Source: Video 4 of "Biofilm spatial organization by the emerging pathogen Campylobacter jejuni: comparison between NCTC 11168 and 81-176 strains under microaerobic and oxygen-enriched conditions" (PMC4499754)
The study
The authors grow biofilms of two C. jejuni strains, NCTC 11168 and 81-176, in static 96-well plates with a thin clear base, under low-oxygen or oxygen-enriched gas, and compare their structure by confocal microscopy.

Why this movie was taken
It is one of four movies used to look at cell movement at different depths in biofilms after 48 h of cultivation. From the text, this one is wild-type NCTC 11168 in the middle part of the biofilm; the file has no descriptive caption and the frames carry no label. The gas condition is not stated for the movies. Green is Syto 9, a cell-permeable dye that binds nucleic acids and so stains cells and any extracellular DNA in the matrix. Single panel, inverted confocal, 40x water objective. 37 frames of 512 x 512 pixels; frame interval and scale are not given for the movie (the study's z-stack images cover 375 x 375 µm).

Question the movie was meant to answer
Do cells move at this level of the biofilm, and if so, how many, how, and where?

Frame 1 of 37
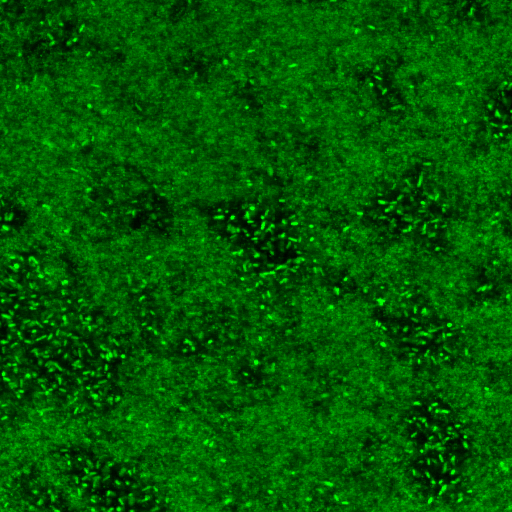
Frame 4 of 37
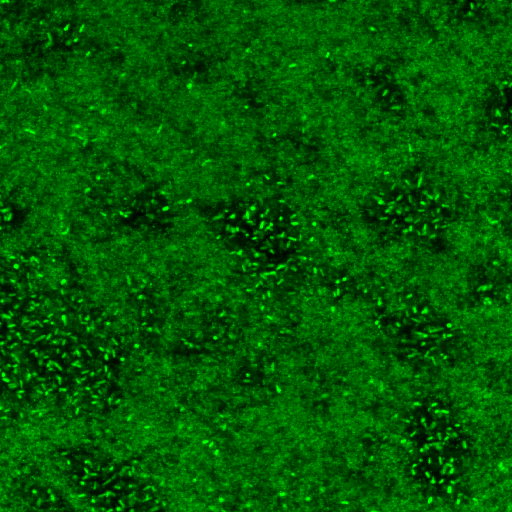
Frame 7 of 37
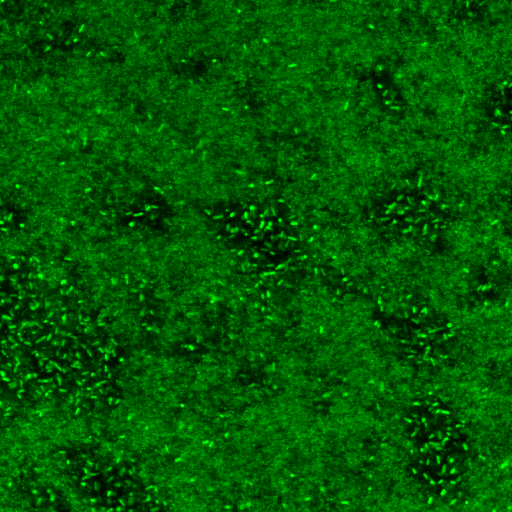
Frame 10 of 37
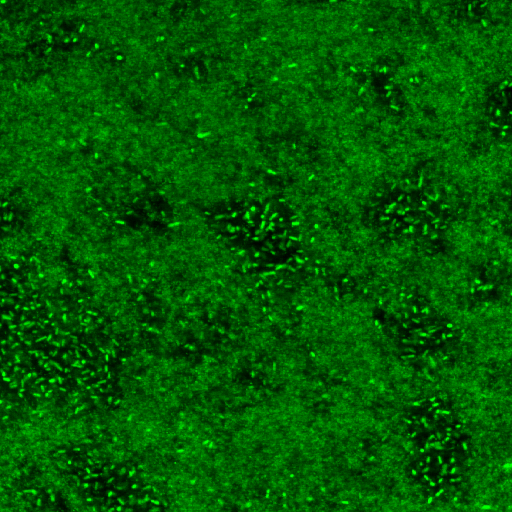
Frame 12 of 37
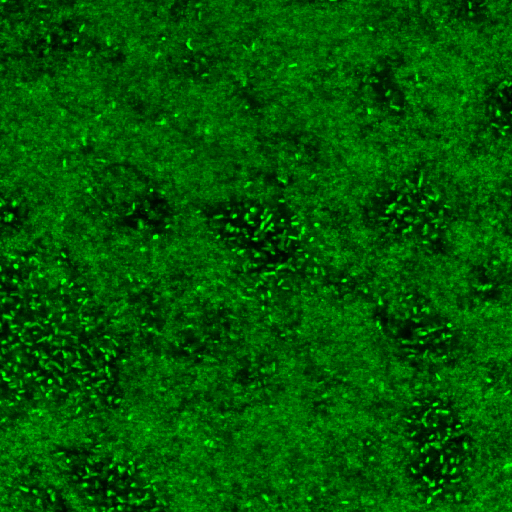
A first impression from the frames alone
Anchoring follows local cell density, not Syto 9 haze. Seen: the best-held cells sit in clusters whose gaps are nearly dark to Syto 9. The earlier position matching gives about nine in ten held per frame in clusters, seven in ten in the haze and half in the equally dark sparse patch. Many cluster rods are visibly separated yet keep their places. Inference: if the haze is extracellular DNA, it is not the main thing holding the clusters. Cell-cell or flagellar contacts, or a matrix that Syto 9 does not stain, would fit better. The background and notes treat DNA and contacts together and do not separate them. Caution: dark gaps may partly reflect optics, and thin DNA strands may be below detection.

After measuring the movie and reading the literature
Clusters hold cells without bright DNA-stain haze
In one movie of a Campylobacter biofilm, cells in crowded clusters stay in place although the gaps between them are nearly free of DNA-stain haze, while equally dark but sparse pockets keep only about half; crowding alone is not the cause, and the haze itself is a fixed layer in which visible cells, moving or still, are about three times rarer.

First, what is missing: nothing in these movies identifies the haze or the bond that holds the clusters. That needs DNase, other stains, flagellar mutants and z-stacks. The main result comes from one field.

The first reader saw that clustered cells keep their places although the gaps between them are nearly free of Syto 9 haze. That is real. In the central cluster 95% of 892 cell-frames are matched in the next frame; in the equally dark sparse pocket beside it, 46% of 136. Across the field, retention rises with neighbour number after correction for chance matches. With density controlled, haze has no consistent effect, although sparse cells in the brightest haze are held somewhat more often (0.72 against 0.58), and poorer contrast in haze may hide more. Settled cells are lost in 0.8% of 3,580 cases in clusters and 3.2-3.7% in sparse areas.

Two parts of the interpretation need changing. Density is not a general cause: the bottom-layer movie of the same strain has 961 cells per frame against 337 here, and none held beyond chance. Density marks a cluster, partly because fixed cells make a place dense. Nor are clustered cells the stillest: 20 long-resident haze cells are as still, once measurement noise is matched.

The haze is a fixed layer. Its texture persists through 37 frames and drifts with the clusters. Outside clusters, passing cells are 4.4 times denser in dark openings, in 35 of 35 frames and 19 of 20 patches. Allowing for contrast lost in haze leaves about threefold. One haze body in Video 2 agrees: 6 passing cells inside, about 20 expected. But held cells are rarer in haze by the same factor, so the haze is poor in visible cells of both kinds. I cannot say it repels swimmers.

My reading is a patchy fixed layer with openings, some packed with fixed cells and others crossed by moving ones. Bright haze is not needed to keep clustered cells in place in this plane. Thin DNA, flagellar contact, unstained polymer or attachment out of plane could do it.

The paper says motility falls in the middle layer and that this strain's swimmers lie mostly outside the biofilm; no figure shows the motility experiment. The nearest work already separates flagellar attachment from later DNA, while DNase release warns against dismissing DNA. New here is only the live, per-cell comparison.

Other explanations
1. Density itself anchors cells. For: strong dependence in this movie. Against: Video 3, denser and unheld; partly circular, since fixed cells accumulate and define 'dense'. 15%.
2. Thin or cell-bound DNA below detection holds clusters. For: DNase prevents or disrupts C. jejuni biofilm elsewhere. Against: nothing here. 35%; it would undo the reader's anti-DNA inference.
3. Height or optics: clusters displace the haze or sit at another height, attached out of plane. For: no z data; cells lose contrast in haze. Against: sparse pockets are equally dark, so bright cells do not cause the darkness; correction for contrast leaves about threefold. 35% as contributor.
4. Haze is a film on the well base. For: fixed fine grain. Against: text places this plane mid-biofilm; Video 2's body is a rounded clump. 20%.
5. Crowding gives false matches. Against: chance correction, 30-frame survival. Under 5%.
6. Haze holds isolated cells as well as density holds clustered ones. For: rise to 0.72 in the brightest haze, still long-resident cells. Against: not significant at stricter thresholds. 25%.

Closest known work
Nearest: PMC4148357 (opened). C. jejuni 81-176: flagella needed to adhere, eDNA dispensable for that step, microcolonies precede visible DNA, DNase-treated cells remain as an attached monolayer. Same: attachment separable from visible DNA. Different: fixed samples, no live per-cell retention. It largely anticipates the reader's inference.
PMC4498105 (opened by keyword): DNase I most likely releases attached C. jejuni cells by degrading matrix; bulk assay, argues against a DNA-free bond.
PMC4519771 (opened by keyword): flagella-dependent cell-cell contact and autoagglutination; a candidate bond, not in-biofilm tracking.
PMC9273218 (opened by keyword): Bacillus swimmers in S. aureus biofilm; two species stay in less dense zones. Different species, and host density rather than stained haze.
PMC4372405: search result only, not opened.
Left as new: live per-cell retention in a C. jejuni biofilm set against local stain haze and density, showing high retention in dark-gapped clusters in one field.

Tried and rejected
- Blurred swimmers or camera pattern as haze: rejected.
- Crowded mis-matching: chance correction leaves the effect.
- A fixed pool plus evenly spread swimmers: rejected; settled-cell loss also differs about fourfold.
- Haze cells stiller than cluster cells: measurement noise, same gap in motionless added rods.
- Haze raising retention at fixed density: borderline at threshold 35, absent at 50 and 70.
- Density as a general rule: fails in Videos 1 and 3.
- My first claim that detection is easier in haze: wrong for cells that replace haze; detection is poorer there (0.52 against 0.80 at threshold 40), so 4.4-fold shrinks to about 3-fold.
- My first claim that swimmers in particular avoid haze: withdrawn; held cells are equally rarer.

